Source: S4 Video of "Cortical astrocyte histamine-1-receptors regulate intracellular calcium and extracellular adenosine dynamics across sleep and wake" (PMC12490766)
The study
The authors delete the histamine-1-receptor (H1R) from astrocytes of mouse visual cortex (V1) and study astrocyte calcium, extracellular adenosine, and sleep and wake.

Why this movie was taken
It tests norepinephrine (NE) on slices not previously given histamine. It is a two-photon recording of an acute V1 slice from an H1R-floxed mouse, virally expressing the calcium sensor jRGECO in astrocytes (shown in grey; brighter when calcium rises). Some astrocytes also carry GFP-tagged Cre, which deletes H1R; GFP is not shown. Hand-drawn outlines mark single astrocytes: white = wild-type, yellow = H1R knockout. Coloured patches are calcium events detected by AQuA software. The bath contains TTX to block neuronal action potentials. After a 1-2 min baseline, NE is added to the recirculating bath (10 µM final); the label "NE" at top left marks its entry. Single panel; clock at top right in min:s, 00:01 to 07:01; 0.71 frames per second. Scale bar 50 µm.

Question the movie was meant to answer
What does calcium do in wild-type and H1R-knockout astrocytes before and after NE is added, and do the two groups differ?

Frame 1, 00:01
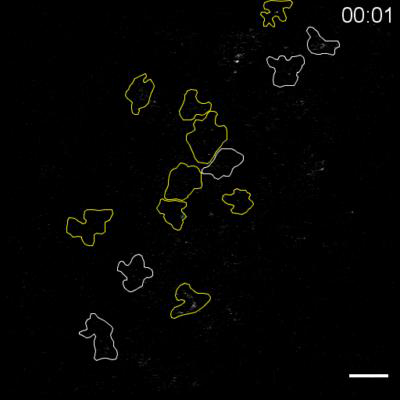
Astrocytes in this V1 slice are at rest, with cytosolic calcium low in both genotypes. jRGECO is barely above background inside nearly all outlines, and no AQuA event is marked. Faint speckled signal appears in one knockout cell low in the field and in an unoutlined area near the upper wild-type cells, perhaps small spontaneous calcium in fine processes or simply brighter sensor expression; one frame cannot tell.

Each outline encloses roughly one astrocyte territory, about 40-50 µm across, where a soma and its bushy processes contact many synapses and vessels. In other work, NE from locus coeruleus axons acts on astrocytes largely through α1-adrenergic receptors: Gq activates phospholipase C, and IP3 releases calcium from the ER, mainly via IP3R2. H1R also couples to Gq, so histamine and NE probably converge on the same store.

Deletion is mosaic: nine knockout and five wild-type cells share one slice and bath, in places as direct neighbours. NE therefore tests whether cells lacking H1R keep working adrenergic receptors and calcium release. If they do, both groups should respond; a weak knockout response would suggest a broader defect. TTX blocks spike-driven transmitter release, favouring a direct astrocyte response, although spike-independent release and astrocyte-to-astrocyte signalling remain possible.

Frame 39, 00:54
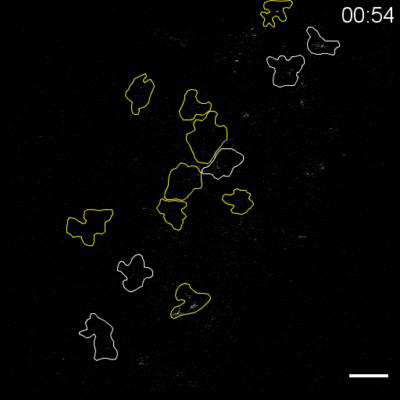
Before NE arrives, a few astrocytes produce small, local calcium events on their own, while most stay quiet. The low knockout cell is active first: release lights part of its upper lobe at 00:02-00:07 and recurs there around 00:13 and 00:22-00:25. The central knockout cell gives the largest rise: calcium climbs in its interior by 00:09, is strong at 00:19 and fades by 00:27, and a smaller event at 00:36 is nearly gone by 00:46. The knockout cell above it shows brief spots at its lower end at 00:19, 00:36 and, most clearly, 00:48. In the adjoining wild-type cell, activity begins at the tip nearest these cells around 00:19, reaches further inside by 00:36-00:46, and has subsided by 00:54.

Spontaneous activity therefore needs neither H1R nor neuronal spikes. Brief ER release or calcium entry through the plasma membrane could cause it. Three of the four active cells are neighbours, which hints at signalling between them, but chance timing is equally possible, and the low knockout fires alone.

The low knockout's repeats in one lobe, about 8-9 s apart, show that its calcium source recovers quickly. A spot near its middle stays lit between events, which could be brighter sensor expression or steady resting calcium there.

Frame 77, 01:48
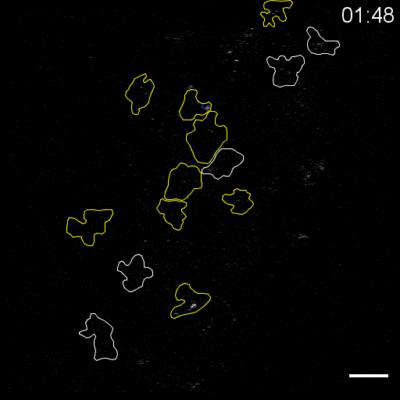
Astrocytes are still in baseline: no NE label has appeared, and calcium rises only in small, isolated patches while most cells of both genotypes stay quiet. The uppermost knockout cell of the central chain shows signal in the same side lobe at 01:02, 01:29 and 01:48, with quiet frames between. Its knockout neighbour produces another spot at its lower end at 01:02, near where it was active earlier, and one at its side at 01:35. Such repetition suggests local hot spots, perhaps clustered IP3 receptors or a calcium entry site in the processes, which recharge between releases without recruiting the whole cell. The previously active central knockout cell is now quiet, so no regular rhythm is evident.

The lowest wild-type cell shows a faint event at 01:09-01:12, so spontaneous activity occurs in both genotypes, too sparsely to compare rates.

The low knockout cell has moved its release from the upper to the lower lobe, with events there at 00:55 and 01:21, while its middle spot stays lit. Different parts of one astrocyte can thus release separately.

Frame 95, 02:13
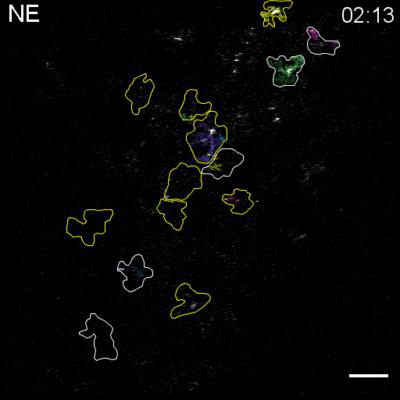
Astrocytes are now switching from sparse local activity to broad calcium release as NE enters the bath, and both genotypes take part. After near silence around 02:00, small events appear by 02:09 in a lobe of the lower of the two uppermost wild-type cells, in the central wild-type cell and at the lower edge of the top knockout cell of the chain. By 02:13 that wild-type lobe event fills its cell, and the second knockout cell of the chain and the knockout cell at the top edge are also strongly active.

Spread from lobe to whole cell within about 4 s fits regenerative IP3-driven ER release, probably through α1 receptors. Knockout cells therefore seem to keep Gq signalling and a filled store without H1R.

Recruitment is incomplete: the lowest wild-type cell and several knockout cells remain quiet. Stronger early responses toward the top suggest NE reaches that side first. Yet weak release has already begun further down, in the isolated knockout right of the central cells at about 02:10 and in the left lobe of the wild-type above the lowest at 02:11, while the upper-left knockout stays silent. Sensitivity must differ between cells, or NE crosses the slice obliquely. The 02:09 events precede the label by about a second, so they could be spontaneous or the first NE effect.

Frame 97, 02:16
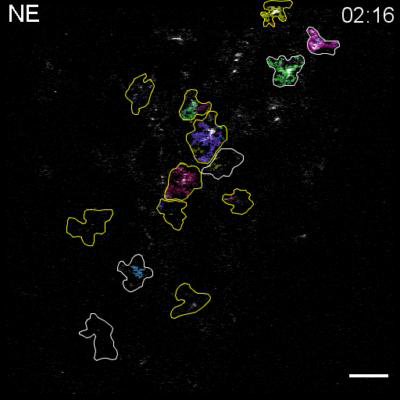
The NE response is still recruiting astrocytes, and individual cells go from local to near-global calcium release within about 3 s. The uppermost wild-type cell, active mainly at one tip at 02:13, fills its branches and body by 02:16. The central knockout cell, nearly silent at 02:13, shows faint signal toward its upper side at 02:14 and is active throughout at 02:16. In the top knockout cell of the chain, calcium spreads inward from the lower edge, and a separate event appears in its side lobe.

Crossing 40 µm this quickly is probably too fast for calcium diffusion alone. More likely IP3 rises throughout the cell, and ER sites release in quick succession, the most excitable first.

The central wild-type cell touches active knockout cells yet keeps only a small, weakening event, so contact with active neighbours is not enough. One lower wild-type cell now has a stronger central event, while the lowest and also the upper-left knockout, much nearer the top, are still quiet. That order fits NE arriving from the side of the two uppermost wild-types and the isolated knockout better than straight from the top, though sensitivity may differ too.

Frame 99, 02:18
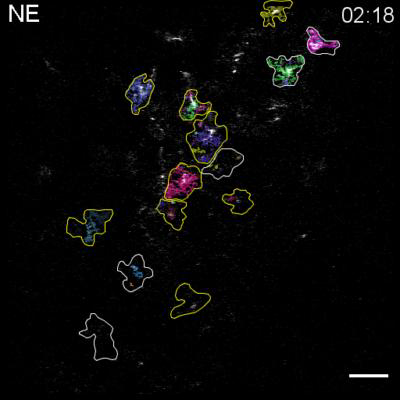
NE is now recruiting astrocytes that had been silent, most of them knockouts, so losing H1R does not prevent a cell from releasing calcium to NE. The upper-left knockout cell goes from faint specks to activity throughout its territory in about 3 s, and the far-left knockout begins a weaker event along its middle and lower branch. Neither touches another outlined cell, which favours NE acting on each directly, though relay through unoutlined astrocytes remains possible.

Cells already responding are at different phases. Calcium keeps rising in the central knockout and uppermost wild-type cells, and extends into the upper tip of the top chain knockout. In the second chain knockout the event thins while one interior spot stays bright, perhaps because SERCA pumps are starting to clear calcium from the processes.

The central wild-type cell still makes only small events although cells further down are responding, so arrival order alone cannot explain recruitment; receptor density or store filling probably differs between cells. The lowest wild-type cell remains silent.

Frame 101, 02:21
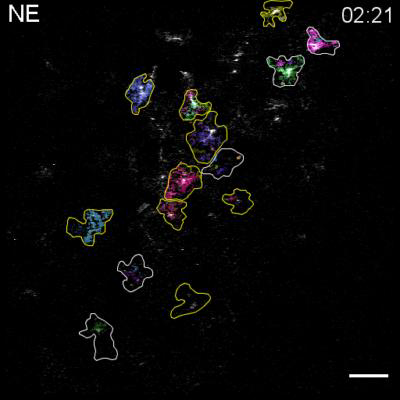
NE recruitment now reaches the far end of the field: the lowest wild-type astrocyte, silent until now, starts a small calcium event in its upper part at 02:20 that is larger by 02:21. Its onset comes about 8 s after the strong early response of the second wild-type, some 430 µm away, and fits NE crossing the field from that side. The low knockout cell, though closer to that side, still shows little beyond its usual speckle. It released calcium repeatedly before NE, so an empty store is unlikely; few adrenergic receptors or weak Gq coupling could explain it.

In the far-left knockout, calcium climbs from the lower branch and middle into the upper-right lobe, but the left lobe stays quiet, suggesting branches can release semi-independently. The knockout below the central one also brightens and fills more of its territory.

Earlier responders are moving past their peak. Calcium thins at the edges of the central knockout while its interior stays bright, and patches of new events appear in the upper lobes of the second wild-type cell as its first event recedes. Fine processes, with a high surface-to-volume ratio, probably clear calcium faster. The central wild-type cell adds only small, separate events.

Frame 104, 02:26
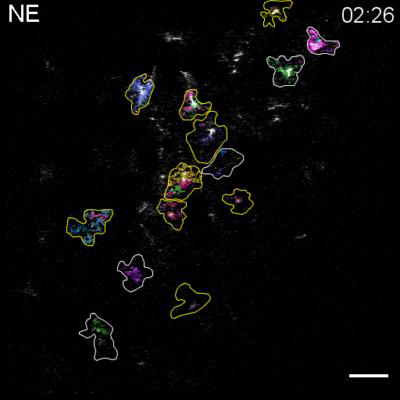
The NE response is changing from first recruitment to a mix of continued release, renewed local release and decay within single astrocytes, in both genotypes. In the central knockout, the initial cell-wide event contracts toward the interior, then separate events appear in its lower part by 02:24 and across its upper part at 02:26. Its whole-cell signal falls by about a quarter by 02:23 and climbs back by 02:25, so this is renewed release rather than one prolonged rise. With NE still present, continued IP3 production could let ER sites that have recovered fire again.

The far-left knockout's left lobe joins by 02:23, so my suggestion of semi-independent branches now looks more like a delay of a few seconds. Its upper-right lobe then starts another event.

The second chain knockout falls back to one bright interior spot, and the second wild-type cell loses its upper-lobe events but keeps a bright centre, consistent with faster clearance in processes. Meanwhile the wild-type cell just above the lowest builds a compact central event. The central wild-type and low knockout remain weak, so poor responsiveness does not track genotype.

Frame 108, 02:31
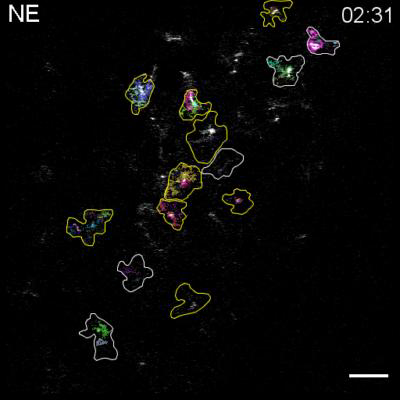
Single astrocytes are now out of step in their NE response: some are ending calcium release while others extend it, in both genotypes. The wild-type cell just above the lowest keeps its compact event only until about 02:27, then it thins to a strand toward the left lobe. The lowest wild-type instead brightens in its upper part and adds a separate mid-cell event. This late build-up fits its late onset.

In the central knockout, the upper event spreads down the lower-left side by 02:28 as the earlier lower event disappears, while the knockout below it fills toward its lower tip. The far-left knockout's broad rise collapses between 02:28 and 02:31, leaving small new events in its left and upper-right lobes. The second wild-type cell also re-ignites an upper lobe. Such repeats within lobes suggest that sustained IP3 re-triggers recovered ER sites, though AQuA splitting remains possible.

The central wild-type falls silent by 02:30, and the low knockout stays weak.

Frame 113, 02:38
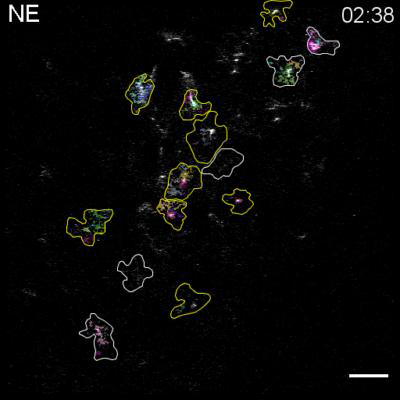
Under continued NE, astrocytes of both genotypes keep re-firing calcium in their outer lobes while their interiors stay raised. The far-left knockout gives the clearest case: after its broad rise collapsed, calcium returns through the upper-right lobe by 02:35 and appears in the lower branch. The intervening fall makes AQuA splitting a less likely explanation in this cell. The central knockout starts another event along its left side at 02:33, which extends toward the lower end by 02:37 and then thins around a steady interior spot; the cell below follows in its upper part at 02:37. That order could be relay between neighbours or coincidence.

Wild-type cells do the same. In the second one, calcium fills the lower part, then shifts from one upper lobe to the other; the lowest swaps its upper event for one reaching its lower end.

Sustained IP3 with locally recovering receptors and SERCA refilling probably drives this cycling. The wild-type cell above the lowest makes only a brief spot at 02:34 and, like the central wild-type, goes quiet.

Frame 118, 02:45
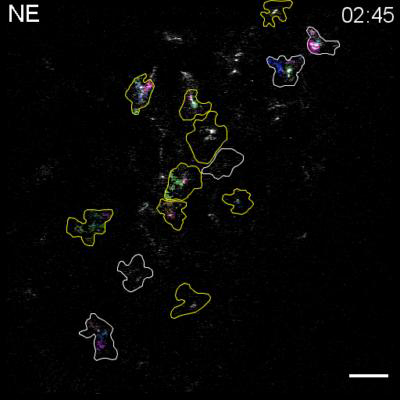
Under sustained NE, astrocytes of both genotypes keep releasing calcium, but now mostly in parts of the cell that fire and recover within seconds. In the second chain knockout, the lingering interior spot flares to about 20 µm across by 02:41-02:42 and shrinks by 02:45 without refilling the cell. After the initial cell-wide release, some ER sites are probably still depleted or their IP3 receptors inactivated, so a new release stops where its neighbours cannot join.

The central knockout fires again along its left side from 02:42 to its lower end by 02:44, about 9 s after its last left-side event, perhaps the local recovery time. The cell below only fades this time, which weakens my relay suggestion. The upper-left knockout ignites one edge at 02:44, just as the second wild-type starts filling an upper lobe; they do not touch, so each probably cycles independently.

The lowest wild-type's long event gives way to two smaller mid-cell ones. The central wild-type and the one above the lowest stay quiet.

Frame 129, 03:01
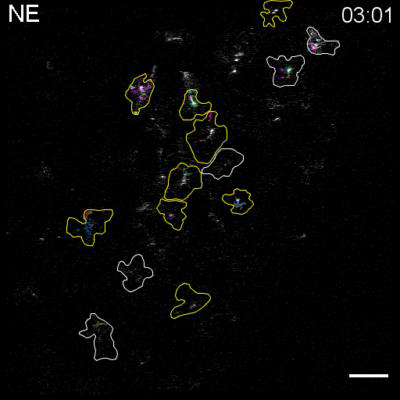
Under continued NE, calcium release in astrocytes of both genotypes is becoming weaker and more local, without stopping. The central knockout's left-side event dwindles by 02:52 and does not return, leaving only faint interior activity; the 9 s I proposed as its local recovery time therefore does not hold as a regular cycle. Store depletion, IP3-receptor inactivation or α1-receptor desensitisation could each explain this.

Other cells still recover enough to fire again. The far-left knockout is nearly quiet at 02:51, then refires through its middle by 02:55 and contracts by 03:01. The lowest wild-type does much the same at 02:52-02:55; the two do not touch, so chance timing is likely. The isolated knockout right of the central pair, weak until now, fires in its left lobe at 02:48 and in its interior from about 02:58.

The second wild-type keeps a bright centre while its left-lobe event fades; the uppermost stays active until about 02:58, then dims. A small 02:51 event at the central knockout's border does not engage the silent central wild-type.

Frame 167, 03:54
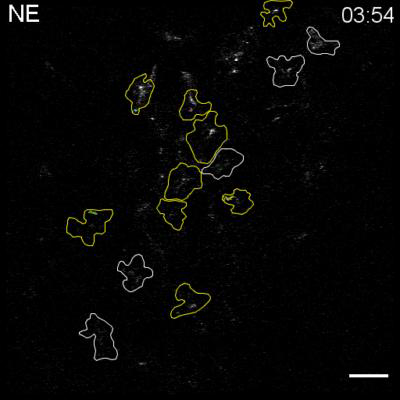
Astrocytes of both genotypes fire a second round of strong release and then subside, so that by 03:54 only small events remain. At 03:04-03:09 calcium refills the uppermost wild-type, spreads through the left part of the second, and fills the interior of the wild-type above the lowest and much of the central wild-type's left half; the upper-left knockout fills by 03:12. Such near-coincidence in cells that do not touch could be chance or relay through unoutlined astrocytes. NE recirculates, so washout is unlikely to explain the later decline; α1-receptor desensitisation, reduced IP3 production or partly empty stores could each contribute.

The central wild-type corrects my view of it as poorly responsive: its 03:09 event is gone by 03:19 and smaller patches return at 03:31-03:36. The wild-type above the lowest fires weakly at 03:27 and again across its interior at 03:43. Both therefore still hold releasable calcium, although these late events could be spontaneous.

Knockouts refire too. The central and second chain cells each release in two separate patches at 03:19, the top chain cell fires in its lower part at 03:19 and 03:46, the far-left at 03:30-03:33, and even the low knockout lights its right tip at 03:12. The uppermost wild-type dims at 03:19, recovers by 03:27-03:36, then fades. Release wanes with or without H1R.

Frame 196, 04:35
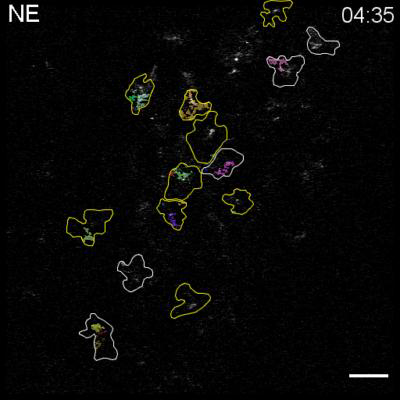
Astrocytes of both genotypes regain calcium release under continued NE, so the decline I described up to 03:54 was not a steady run-down. Through 04:01-04:28 only a few cells fire at a time, but by 04:35 five knockouts and three wild-types are active together. The top chain knockout fires in its interior at 04:17-04:22, falls almost quiet by 04:25, and refires across its whole territory at 04:32-04:35. The central knockout fires along much of its length at 04:21, fragments, then releases in its upper part.

Refilling this much of a cell argues against lasting store depletion or complete α1-receptor desensitisation. More likely, continuing Gq drive re-triggers ER sites as SERCA refills them and IP3 receptors recover. In midbrain (VTA) astrocytes, calcium likewise oscillates through minutes of 10 µM NE with little sign of strong desensitisation (PMC11720743). Spontaneous events may contribute, though activity exceeds the baseline.

The central wild-type fires at 04:01 and 04:35, after 03:09 and 03:31-03:36, suggesting recovery over roughly half a minute. The 04:35 clustering spans cells that do not touch, so it could be chance or relay through unoutlined astrocytes. A faint brightening of the entire field peaks with it and may exaggerate the synchrony, but it is far too small to create the events, several of which had begun by 04:32.

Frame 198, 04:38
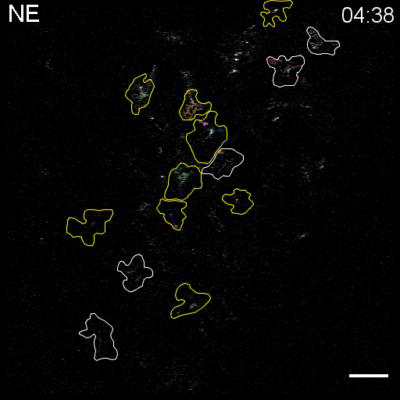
The burst of calcium release seen at 04:35 ends within about 3 s in most of the active astrocytes, of both genotypes, so both can lower calcium quickly while NE is still present. The far-left knockout's lower-branch event and the lowest wild-type's events are dim by 04:36 and gone by 04:38, and the central wild-type's interior event follows the same course. Unoutlined bright spots persist, arguing against lost focus. The faint field-wide brightening also ends in these seconds, but the event patches fall much further than the background. SERCA and plasma-membrane pumps probably clear calcium once local ER release stops.

Clearance is uneven: the top chain knockout and the central knockout's upper part dim but remain active, as expected after a larger or longer release. In the second wild-type, the event extends from the left lobe toward the right while already weakening.

The second chain knockout begins a small event near its top, faint at 04:36 and clear at 04:38, close to its active upper neighbour. Relay is possible, but so is independent firing. The near-simultaneous decline leaves shared timing or chance unresolved.

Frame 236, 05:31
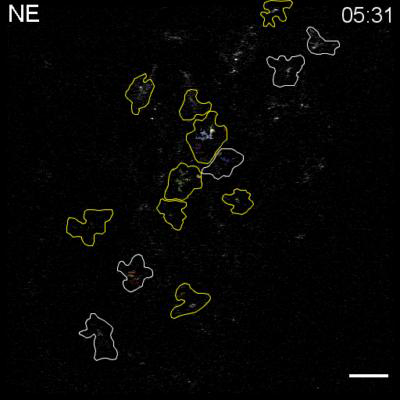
Under continued NE, astrocytes of both genotypes pass from near silence at 04:46 to renewed release, so stores remain usable about three minutes into the response. Two cells still release almost throughout: the upper-left knockout fills by 04:49-04:52, its signal more than tripling, and the uppermost wild-type fills at 04:56-04:59. Neither needs a neighbour within its own outlined group to fire, and near-global release clearly survives with or without H1R.

Other events stay within part of a cell. At 05:13 several separated cells are active, including the top-edge and top chain knockouts, an upper lobe of the second wild-type and the wild-type above the lowest. Shared timing or chance remains unresolved.

The central wild-type fires at 04:59, again across much of its interior at 05:06, and is quiet by 05:13, with a weak patch at 05:31. The 04:59 event fits the roughly half-minute recovery I proposed, but the repeat 7 s later shows that some ER sites can fire much sooner. The adjoining tip of the second chain knockout lights up at 05:13 and their border at 05:23, so relay from wild-type to knockout is possible, as is independent firing.

That knockout's persistent interior spot brightens at 05:23 and release extends beside it by 05:31, consistent with a hot spot recruiting recovered ER sites without H1R.

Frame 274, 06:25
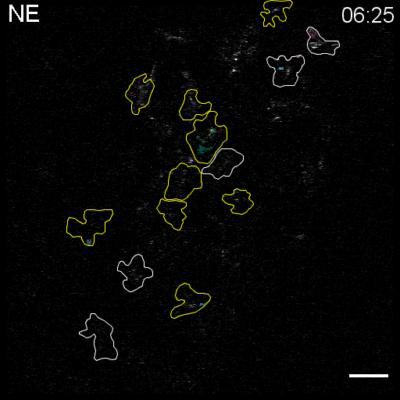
Four minutes into the NE response, astrocytes of both genotypes still release calcium, but mostly in brief, partial-cell events that pass from one cell to another without engaging the whole group. The wild-type above the lowest is the most regular: it fires across its interior at 05:38, is quiet by 05:50, fires more weakly at 05:54-05:57 and strongly again at 06:12. Spacing of about 16-17 s suggests that its stores and IP3 receptors recover well within that time under steady NE. The lowest wild-type also repeats, at 06:02, 06:08 and 06:16, each event small.

In the second chain knockout, release resumes around the persistent interior spot at 06:16 and extends toward the cell's lower part by 06:25. This repeats the 05:31 pattern and strengthens the idea of a hot spot recruiting recovered ER sites without H1R. The isolated knockout fires briefly at 05:41.

The central knockout fires in its lower part at 05:58-06:00, and the cell below lights up just across their border at 06:07 and again at 06:21. Gap-junction or ATP relay is possible, but such pairing has been inconsistent. The central wild-type fires again at 05:50 and more weakly at 06:09 and 06:16, so its recovery time is not fixed.

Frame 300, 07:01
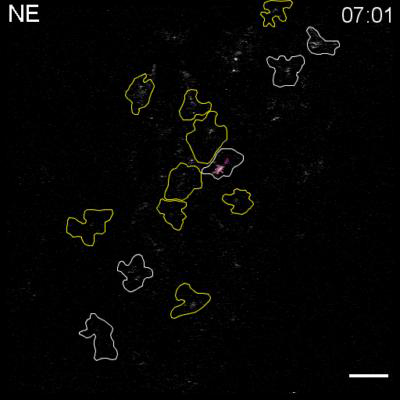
Almost five minutes into NE, astrocytes of both genotypes fire one more scattered round of calcium release, fall nearly silent by 06:49, and then only a few restart. At 06:31 release spreads through the second chain knockout's interior and lower part. The top chain knockout is active in its upper part, away from their shared border, which argues against simple contact relay. Its activity moves to the lower part by 06:36-06:43, perhaps as ER sites there recover. The lowest wild-type fires in its upper part at 06:31 and then lower down by 06:35. Around 06:38 the upper-left knockout, the second wild-type's upper lobes and the wild-type above the lowest also fire.

The central wild-type restarts by 06:56 and strengthens by 07:01 while its knockout neighbours stay quiet, so its store is still releasable. The isolated knockout and the lowest wild-type add small events at 06:56. The roughly 40 s since the central cell's faint 06:16 event makes its recovery only loosely regular.

Over the whole movie, both groups go from sparse activity to a strong NE response and then intermittent release. First-response peaks overlap fully between genotypes. After 03:00 wild-types brighten somewhat more often, about 10 against 6 times per cell, but the marked events show no such difference, so this is only a hint. H1R loss therefore appears to spare adrenergic calcium signalling.

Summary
Each jRGECO-expressing astrocyte probably uses Gq-linked receptors to make IP3, which releases ER calcium that pumps then clear; the movie shows the calcium, not these steps. Until about 02:00, astrocytes of both genotypes were mostly quiet, with brief local events despite TTX, so neuronal spikes are not needed for this activity. As NE entered, release became broad: several cells were strongly active by 02:13, and single cells went from local to near-global calcium in about 3 s by 02:16. Recruitment reached the lowest wild-type cell at 02:20, some 430 µm from the second wild-type and about 8 s after its strong early response. From about 02:23 cells fell out of step, with lobes firing again while interiors stayed raised (02:38). A second strong round at 03:04-03:12 involved four wild-types and the upper-left knockout. Release weakened toward 03:54 and recovered at 04:35, when five knockouts and three wild-types fired together, most falling quiet within about 3 s. Single cells still released almost throughout at 04:51 (knockout) and 04:58 (wild-type). Mostly partial-cell events continued until 07:01, when mainly the central wild-type was active. Recovery under continued NE argues against lasting store depletion or complete receptor desensitisation.

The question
Before NE, wild-type and H1R-knockout astrocytes show sparse, local calcium events (00:19, 01:02, 01:12). After NE, both groups respond with large rises (02:13-02:26, clearest at 02:16), then intermittent release (02:38, 03:06, 04:35). The first responses show no obvious genotype difference: amplitudes overlap fully, and each group has strong, weak and late responders, including the low knockout, with no clear early rise, and the central wild-type, weak until 03:09. In the companion histamine movie, by contrast, most wild-types brighten strongly while the knockouts change little, so the deletion is effective and a lost response would be noticed. H1R loss therefore seems to spare NE-evoked calcium release. The movie answers clearly that knockouts respond, but only partly whether the groups are equal. Wild-types brightened somewhat more often after 03:00 (about 10 against 6 times per cell), yet the marked events do not show this. Five wild-types and nine knockouts in one slice cannot settle modest differences in amplitude, rate or latency.

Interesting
1. The second chain knockout keeps a bright interior spot after its first response (02:38, 04:35, fainter at 07:01), and release repeatedly extends around it (05:31, 06:25). The spot was almost dark before NE, so sensor-rich structure alone does not explain it. It could be the soma or a cluster of IP3 receptors holding calcium up, perhaps helped by store-operated entry, which sustains the late NE response in olfactory bulb astrocytes (PMC8021869). Confidence is high for persistence, low for cause. Removing external calcium and local IP3 uncaging would test it.

2. Readiness to fire differs between cells, independent of neighbours. The central wild-type stayed weak while adjoining knockouts fired (02:16-02:38), yet released calcium later; the low knockout released repeatedly before NE (00:02-00:25, 00:55, 01:21) but gave almost no early NE response. Low receptor density or weak Gq coupling could explain both. I am fairly sure of the pattern, not the cause. α1-receptor labelling, gap-junction block and repeated NE trials would help.

3. Many cells fired together at 04:35 and most fell quiet within about 3 s, though several do not touch. This could be relay through unoutlined astrocytes, a shared signal or chance; a faint brightening of the entire field at 04:34-04:36 may also exaggerate the synchrony. Confidence is low; shuffled event times across slices, then purinergic or gap-junction block, would test it.

